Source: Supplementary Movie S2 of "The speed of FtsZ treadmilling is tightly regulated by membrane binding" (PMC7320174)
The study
The authors rebuild part of the bacterial division machinery without cells. They put purified Escherichia coli FtsZ, a tubulin-like protein that polymerises with GTP, on flat supported lipid membranes. The FtsZ is fused to YFP and a membrane-targeting sequence (mts) so that it can bind the membrane directly. They change the membrane anchor, the GTPase domain or the C-terminal linker and compare how the protein behaves.

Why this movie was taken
It belongs to the GTPase-domain experiments. The text cites it for FtsZ-YFP-mts carrying the point mutation D299A; the caption itself gives no details. Single greyscale panel, TIRF microscopy (100x, 488 nm excitation); bright signal is YFP-tagged FtsZ at or near the membrane (E. coli polar lipid extract). Conditions were 0.2-0.5 µM protein, 4 mM GTP and 5 mM Mg2+. There are 101 frames; the methods give one image every 3 or 10 s, but not which applies here. No clock or scale bar is visible.

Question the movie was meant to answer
What structures does this GTPase-domain variant form on the membrane, and how, if at all, do they change or move over time?

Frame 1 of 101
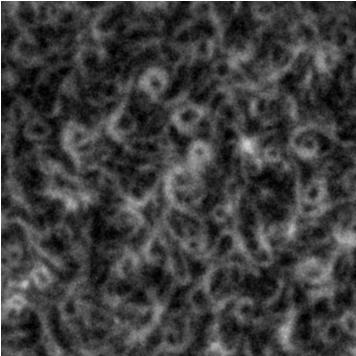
The system is a stripped-down bacterial division machine: FtsZ, which normally builds the ring at mid-cell, on a flat E. coli lipid membrane without its usual anchors FtsA and ZipA. Here the mts helix ties FtsZ to the lipid and YFP reports where it accumulates. FtsZ subunits bind GTP, join head to tail into protofilaments, and hydrolyse GTP at the interface between neighbours, which weakens that contact. Net gain at one end and loss at the other gives treadmilling, in which a filament advances while its individual subunits stay put. In earlier work, wild-type FtsZ-YFP-mts formed rotating, chiral vortices on such membranes. The experiment asks whether D299A, in the GTPase domain, alters assembly, curvature or this turnover.

The mutant has already polymerised on the membrane, so D299A abolishes neither assembly nor binding. Its filaments form a crowded mesh of curved bands, including many small closed rings with dark centres, open arcs and one spiral-like coil, alongside longer, straighter strands. The repeated rings suggest intrinsically curved filaments, probably loosely bundled, since each band likely holds several protofilaments below optical resolution. Brighter patches mark denser FtsZ, perhaps overlapping bundles. One frame cannot distinguish treadmilling rings from static ones; that needs the following frames.

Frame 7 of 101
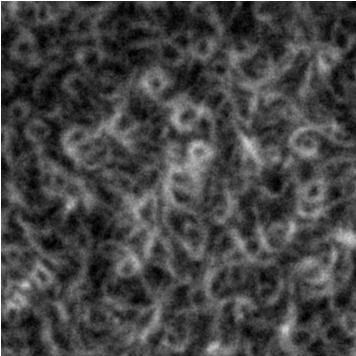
The D299A network remodels while much of its architecture stays in place, and the first sign of circulation appears: on the upper central ring and the coil to its right, FtsZ-dense sectors shift clockwise along bands that do not themselves move (six frame intervals, 18 or 60 s). Several small rings keep their positions and central holes, whereas the strands between them change. The dense FtsZ patch draws out progressively into a short oblique band, probably as overlapping filaments align. The coil develops a clearer outer arm, and toward the lower left a vague cluster becomes a well-defined ring. The large FtsZ-poor gap partly fills as its side wall fades and curved strands appear inside it.

Density travelling round a stationary ring is what treadmilling would produce, with gain at one end of each filament and loss at the other; filaments gliding along the ring could look the same. Most other rings are too evenly labelled to read over so few frames. Wild-type FtsZ-YFP-mts rings also rotate clockwise on such membranes (PMC5979038). The strand changes could also involve rebundling or recruitment from solution.

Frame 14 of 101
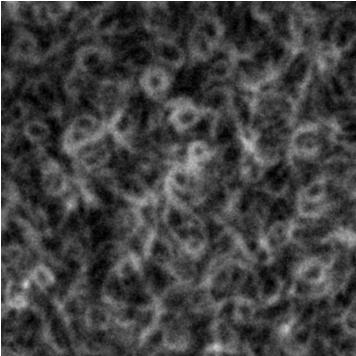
The D299A rings hold their places while FtsZ keeps circulating along at least some of them, and the filaments connecting them keep rearranging (seven intervals, 21 or 70 s). On the upper central ring, dense and dilute sectors continue clockwise by roughly 10-15° per frame; a weaker clockwise drift shows on the uppermost ring, which also becomes rounder and more even. The lower-right cluster opens into a clear ring. Persistence is not universal: the small ring toward the lower left that had sharpened by frame 7 has loosened into an open arch, and the coil's outline becomes less smooth. The dense oblique band, which I read as aligning filaments, has dimmed and now forks, so any bundling was temporary. Beside it, faint curved strands outline a wider, rounded loop.

Filaments bent round a closed path can hold their place while subunits exchange along it, whereas free strands can shift, shrink or rebundle; that is probably why rings outlast their surroundings. Overall FtsZ coverage looks similar, favouring redistribution over net assembly. Several other rings show no readable direction in this short interval.

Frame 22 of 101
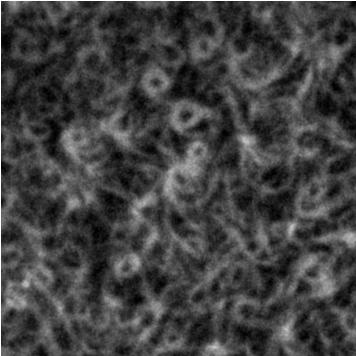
The D299A rings are now clearly rotating: sectors of differing FtsZ density move clockwise, by roughly 6-16° per frame, on most of the well-formed rings across the field (eight intervals, 24 or 80 s). Because the rings themselves stay put, this fits filaments treadmilling along closed tracks. In the same system GTPase-deficient T108A rings were static (PMC5979038), so D299A probably still hydrolyses GTP.

Around this circulation, filaments open and close rings. The open arch at lower left breaks into fragments by about frame 18, then closes into a compact ring that remains through frame 22. Another small ring sharpens near the top, and the upper central ring loses its ragged outer strand and becomes smoother. Meanwhile the right-hand coil opens into arcs, the lower-right ring breaks up, and the elongated loop below centre gives way to loose strands. At upper right, patchy strands join into a broad, smooth arc, much less curved than the rings, so bundling or crowding may limit bending. Intrinsic curvature probably favours closure when filament ends meet, while subunit loss or breakage reopens the loop. The uppermost ring keeps its size and position throughout, which now fits balanced gain and loss better than a frozen structure.

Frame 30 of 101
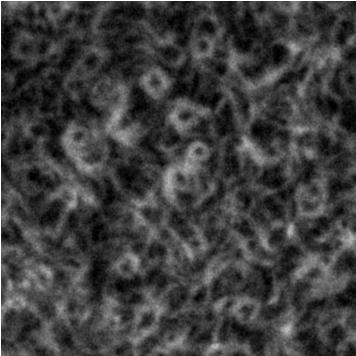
The D299A rings keep rotating clockwise while filaments around them switch between open arcs and closed rings (eight intervals, 24 or 80 s). On the uppermost, upper central and near-top rings the density pattern advances by roughly 10-14° per frame, although their outlines hardly move. At far right, loose arcs join into an elongated closed loop, and near the bottom a small ring sharpens. The tiny ring at centre also becomes crisper, still joined by a band to the larger arc below it. The broad upper-right arc goes the other way, losing its curve from about frame 27 and ending as a nearly straight oblique strand, so that gentle bend was not stable. Left of the uppermost ring, a short strand extends upward into a hook, by end growth or by joining neighbouring filaments.

The uppermost ring has held its place since at least frame 14 (48 or 160 s). Wild-type FtsZ-YFP-mts subunits stay in filaments for about 11-15 s (PMC5979038); if D299A is similar, the ring outlives its subunits. Rotation supports ongoing turnover but does not measure residence time, and gliding of whole filaments along the ring is not excluded.

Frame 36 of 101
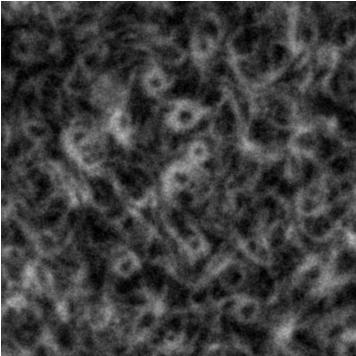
D299A filaments keep joining into curved, closed shapes while established rings rotate in place, so local remodelling continues without dispersing the network (18 or 60 s). The density pattern still advances clockwise on the uppermost, upper central and near-top rings, at roughly 10-14° per frame; several other rings give no clear direction over these few frames. Below centre, two nearly parallel strands become linked at one end by frame 31 and remain a hairpin with a small ring-like tip. The larger arc beneath the tiny central ring tightens around a small hole and loses its outer side strand, leaving two joined rings. The bent dense band to their left shortens into a compact patch, suggesting that its filaments retract, lose subunits or bundle more tightly.

Closure is still not one-way: the small ring near the top merges into a longer loop. The nearly straight upper-right strand bows again as the base of a wider loop, so its straightening was temporary. Lateral contacts probably help shape these junctions, alongside intrinsic curvature. The lower-left ring has now lasted since frame 22, but its own rotation is not readable here.

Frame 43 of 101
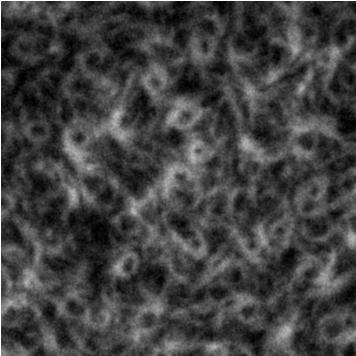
D299A filaments are linking up neighbouring structures in one area and coming apart in another, so the network exchanges connections without net loss, and clockwise rotation continues on the uppermost and near-top rings and less clearly elsewhere (21 or 70 s). The compact patch left of the central ring sends out a band that by about frame 38 reaches the neighbouring arc, so its earlier shortening was reversible. That arc tightens around a clearer hole. Below the tiny ring, the lower of the two joined rings gains a straight strand running to a junction at its lower left, perhaps by end growth or by alignment of filaments already there.

To the right of the hairpin, the looped strands resolve into a V with a small oval loop beside it. At upper right, the wide bowed strand splits into straighter oblique bundles from about frame 41, so low curvature there still looks unstable.

The lower-left ring has lasted since frame 22 (63 or 210 s) but is now oval, which suggests a deformable bundle rather than a rigid circle. Rings can thus circulate FtsZ while neighbouring strands attach to them; the tiny ring itself shows no clockwise drift in this interval.

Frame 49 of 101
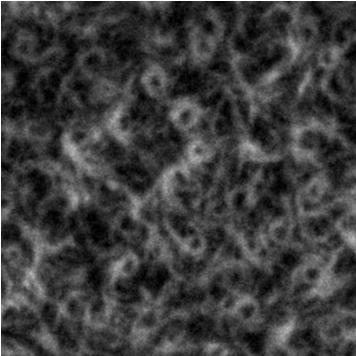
D299A filaments are rounding some rings while opening others, so curvature and connections keep being renegotiated within a mesh of similar density (18 or 60 s). FtsZ still circulates clockwise on the uppermost, near-top and right-hand rings, so this remodelling is superimposed on treadmilling-like rotation. The upper central ring loses the pointed extension on its lower-left side, becoming rounder around a wider hole from about frame 46; the extension may have shortened, been drawn in, or been carried round with the rotating filaments. The hairpin's tip also closes into a clear small ring, and a ring near the bottom right sharpens.

Below the persistent tiny ring, the neighbouring ring loosens into an arc that runs almost continuously into the straight strand reaching the lower-left junction. To the left, another ring opens beside a straighter oblique bundle. Attachment to straight bundles may oppose closure, although subunit loss could open these rings too. At upper right, separated bundles rejoin as a smooth bend, so the splitting seen earlier was reversible. The long-lived lower-left ring now looks hook-like.

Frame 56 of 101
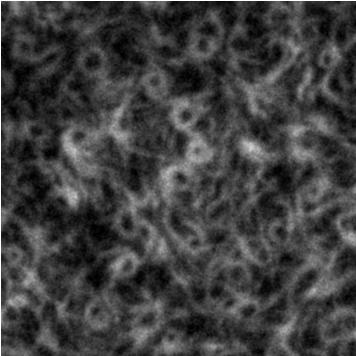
D299A filaments close rings as straight side strands disappear, over seven intervals (21 or 70 s), and clockwise rotation becomes visible on the tiny central ring: an outer lobe shifts from its upper right side past the right to the lower right by about frame 57, as if one filament end were advancing round the ring. The strand joining the arc below the tiny ring to the lower-left junction thins and is largely gone by about frame 53, while that arc tightens around a distinct hole. The long-lived lower-left ring similarly loses its tail and closes again, so its hook shape was temporary. Both cases fit my suggestion that attached straight bundles oppose closure, although curling could equally pull the strand away.

Beside the junction, another ring sharpens by about frame 54, perhaps partly from released filaments. The upper central ring becomes linked to the tiny ring by a short band. Elsewhere, the hairpin's tip ring loosens into a broader hook, a ring toward the lower right stretches into an elongated loop, and the large bend at right shrinks to a dense patch, through subunit loss or bundling. Directional circulation on several rings makes turnover at filament ends the likely driver of these openings and closures.

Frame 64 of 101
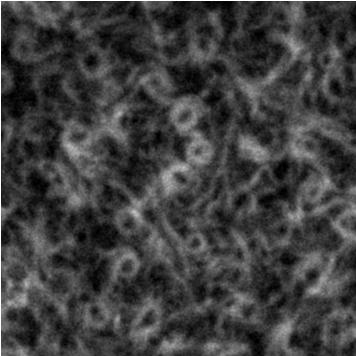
D299A filaments build compact rings and long straight strands side by side over this interval (24 or 80 s), so the mutant still supports both strongly curved and nearly straight arrangements. The hairpin's tip closes into a small separate ring by about frame 63, as its connection to the side strands fades. The upper central ring thickens into a more even band, perhaps by gaining filaments or packing them more uniformly; with that evenness its rotation can no longer be read.

The ring below the tiny central one regains a straight band to the lower-left junction by about frame 60, yet stays closed and keeps circulating FtsZ clockwise, roughly 8° per frame. This weakens my suggestion that attached bundles oppose closure; attachment neither opens this ring nor stops its rotation.

To the right, the dense patch dims and spreads while a thin strand becomes distinct beside it and long, near-parallel strands emerge nearby by frame 63. Filaments may be unbundling from the patch, although new assembly could also supply them. The lower-left ring persists, now rounder.

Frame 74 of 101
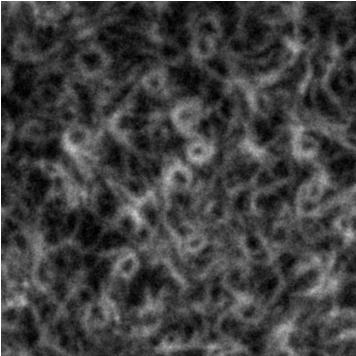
D299A filaments switch partners while local curvature persists: a ring can open and pass into a neighbouring strand without dispersing (10 intervals, 30 or 100 s). The ring below the tiny central one keeps its band to the lower-left junction until about frame 72. By frame 74 that link has a gap, and the ring has become an arch whose left side runs down toward the hairpin's tip, itself loosened from a closed ring. Opening as the band detaches further weakens my idea that attached bundles oppose closure. Subunit loss at one contact and growth or realignment at another could explain the switch.

The tiny ring becomes thicker and more even, while the upper central ring thins on one side into a C-shape, so even this long-lived ring can open. Density moves clockwise on this ring, its lower neighbour and the lower-left ring at roughly 10° per frame, so the thin side may be where filament trailing ends lose subunits faster than leading ends refill. Near the top, an elongated loop resolves into two adjoining rings. The long near-parallel strands right of centre fade by about frame 67, so they were short-lived.

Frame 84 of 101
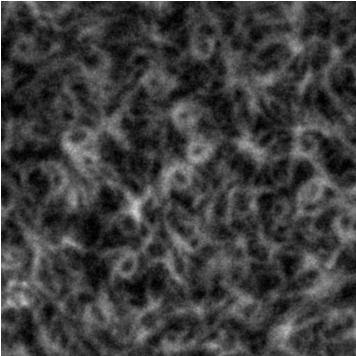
D299A filaments re-close two open rings while the hairpin's tip unwinds (10 intervals, 30 or 100 s), so gaps in these rings are repairable. On the C-shaped upper central ring, the weak side shifts clockwise, from facing right at frame 74 to the lower right by about frame 78, before the ring closes around a smaller hole by about frame 80 and then dims. A gap that travels with the rotation, rather than staying at one site, fits growing leading ends and shrinking trailing ends. The arch below the tiny ring closes by about frame 79-81 as its left side strand shortens, perhaps by end loss or by curling in. The hairpin's small tip ring fades from about frame 77, leaving a straighter oblique bundle, which suggests that its filaments opened and aligned with their neighbours.

To the right of these rings, a branched strand bends into an inverted U by frame 81, whose legs then stand among short, near-parallel strands, so straight arrays can form from curved ones. The tiny ring becomes fainter and less even; bleaching could contribute, so this need not mean subunit loss. The lower-left ring endures, with no clear direction of rotation here.

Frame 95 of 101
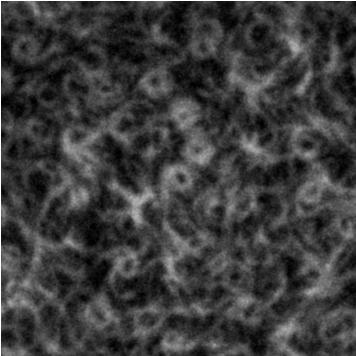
D299A filaments shift toward compact rings over this interval (33 or 110 s), while straighter bundles gather at branched junctions and FtsZ keeps circulating clockwise on the uppermost, tiny, lower-left and right-hand rings. The uppermost ring, at upper left of the central trio, has a distinct hole again by about frame 91, one on the right side sharpens by frame 93, and a new ring emerges near the top right by frame 95. Right of centre, the short near-parallel strands give way to arcs and loops by about frame 91, so those arrays were temporary and conversion between straight and curved arrangements runs both ways.

The central trio holds its place but changes in form: the lowest ring rounds up, the tiny ring broadens, and the upper one contracts around a nearly filled hole. Filaments are probably packing inward or being added, rather than the rings simply bleaching. At upper right, loose strands converge into a Y-shaped junction by frame 89, probably through lateral contacts. The lower-left ring persists and becomes uneven at the end; bright and dim sectors moving round a ring would make it look uneven at any one moment.

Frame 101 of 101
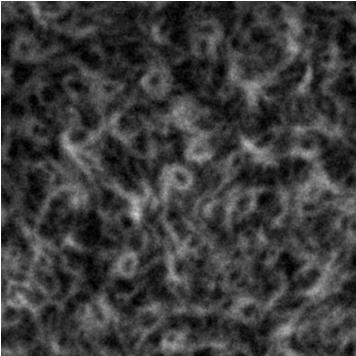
D299A filaments are still exchanging ring and strand arrangements as the movie ends, without net loss of the network (18 or 60 s), and the tiny, lower-left and right-hand rings still rotate clockwise. The ring at right loses its side walls from about frame 98, leaving two short, nearly parallel bands, while the patch to its left draws out into an oblique bundle. Nearby, a long, hairpin-like strand becomes distinct by frame 99, probably as filaments align or grow.

The central trio diverges: its lowest ring stays closed and gains a tail down its left side, again showing that an attached strand need not open a ring, whereas the upper one disperses into a diffuse patch. Below the branched junction, a ring sheds its side strand and becomes a clean oval.

Over the whole movie, D299A makes a dynamic mesh of rings, arcs and bundles that interconvert, in which rings stay in place while FtsZ circulates clockwise at roughly 10° per frame, about one turn in 36 frames. That is the handedness of wild-type FtsZ-YFP-mts (PMC5979038), so the mutation leaves vortex formation and chirality intact. Single-molecule tracking or photobleaching recovery would confirm that subunits exchange rather than filaments glide.

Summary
FtsZ-YFP-mts carrying D299A polymerises on the membrane without FtsA or ZipA, because its mts helix ties it to the lipid. GTP binding supports assembly, while hydrolysis should loosen contacts between subunits.

The filaments were already a dense mesh of small rings, arcs and strands at frame 1, and the mesh persisted to frame 101 (300 or 1000 s). Rings stayed in place while their FtsZ-dense sectors moved clockwise, most clearly on the upper central ring in the first 30 frames and on most well-formed rings by frames 14-22. By frame 22 (63 or 210 s) an open arch at lower left had closed into a ring, which was still recognisable at the end despite changes in shape. Around frame 49 (144 or 480 s) straight strands linked neighbouring rings and loops. At frame 74 (219 or 730 s) the upper central ring opened into a C. It re-closed by about frame 80, then dispersed into a diffuse patch by frame 101, while its lower neighbour stayed closed.

Treadmilling along curved filaments probably drives the circulation; intrinsic curvature, lateral contacts and subunit exchange together probably drive the remodelling, and the movie does not separate them.

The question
The movie answers this largely. D299A forms small rings about a dark centre, open arcs and straighter bundles in one connected mesh (frames 1, 22, 49, 74 and 101). These change: arcs close (frames 14-22), rings open and re-close (frames 74-84), and strands fade, bend and reconnect. The rings are also rotating vortices: density moves clockwise by roughly 10° per frame, without the rings travelling. Wild-type FtsZ-YFP-mts also rotates clockwise, at about 3.9° per second, whereas GTPase-deficient T108A rings are static (PMC5979038). D299A therefore probably retains enough GTP hydrolysis to treadmill.

The movie does not say whether D299A is slower than wild type. At 3 s per frame its speed would be about 3° per second, close to wild type; at 10 s, about 1° per second, clearly slower. Nor does it show individual subunits, so gliding of whole filaments is not strictly excluded.

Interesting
First, the uppermost ring and the tiny central one occupy the same sites from frame 1 to 101 while FtsZ circulates along them, yet the upper central ring shrinks and disperses late. A ring may template its own renewal, or a membrane defect may hold it there. I am confident of the persistence and rotation, unsure of the cause. Photobleaching recovery on single rings, with lipid imaging, would test this.

Second, many rings look similarly small, yet straight bundles coexist and interconvert with arcs (frames 81-91). Curvature may depend on bundling or nucleotide state. My confidence is moderate, as this is judged by eye. Measuring curvature across protein, magnesium and GTP concentrations, with electron or atomic force microscopy of the bundles, would help.

Third, the gap in the upper central ring shifted clockwise before closing (frames 74-80), as expected if leading ends grow while trailing ends shrink. My confidence is moderate, since it is one ring. Sparse labelling of subunits, with the same ring followed at a known frame interval beside wild type, would separate exchange from gliding and show what D299A changes.

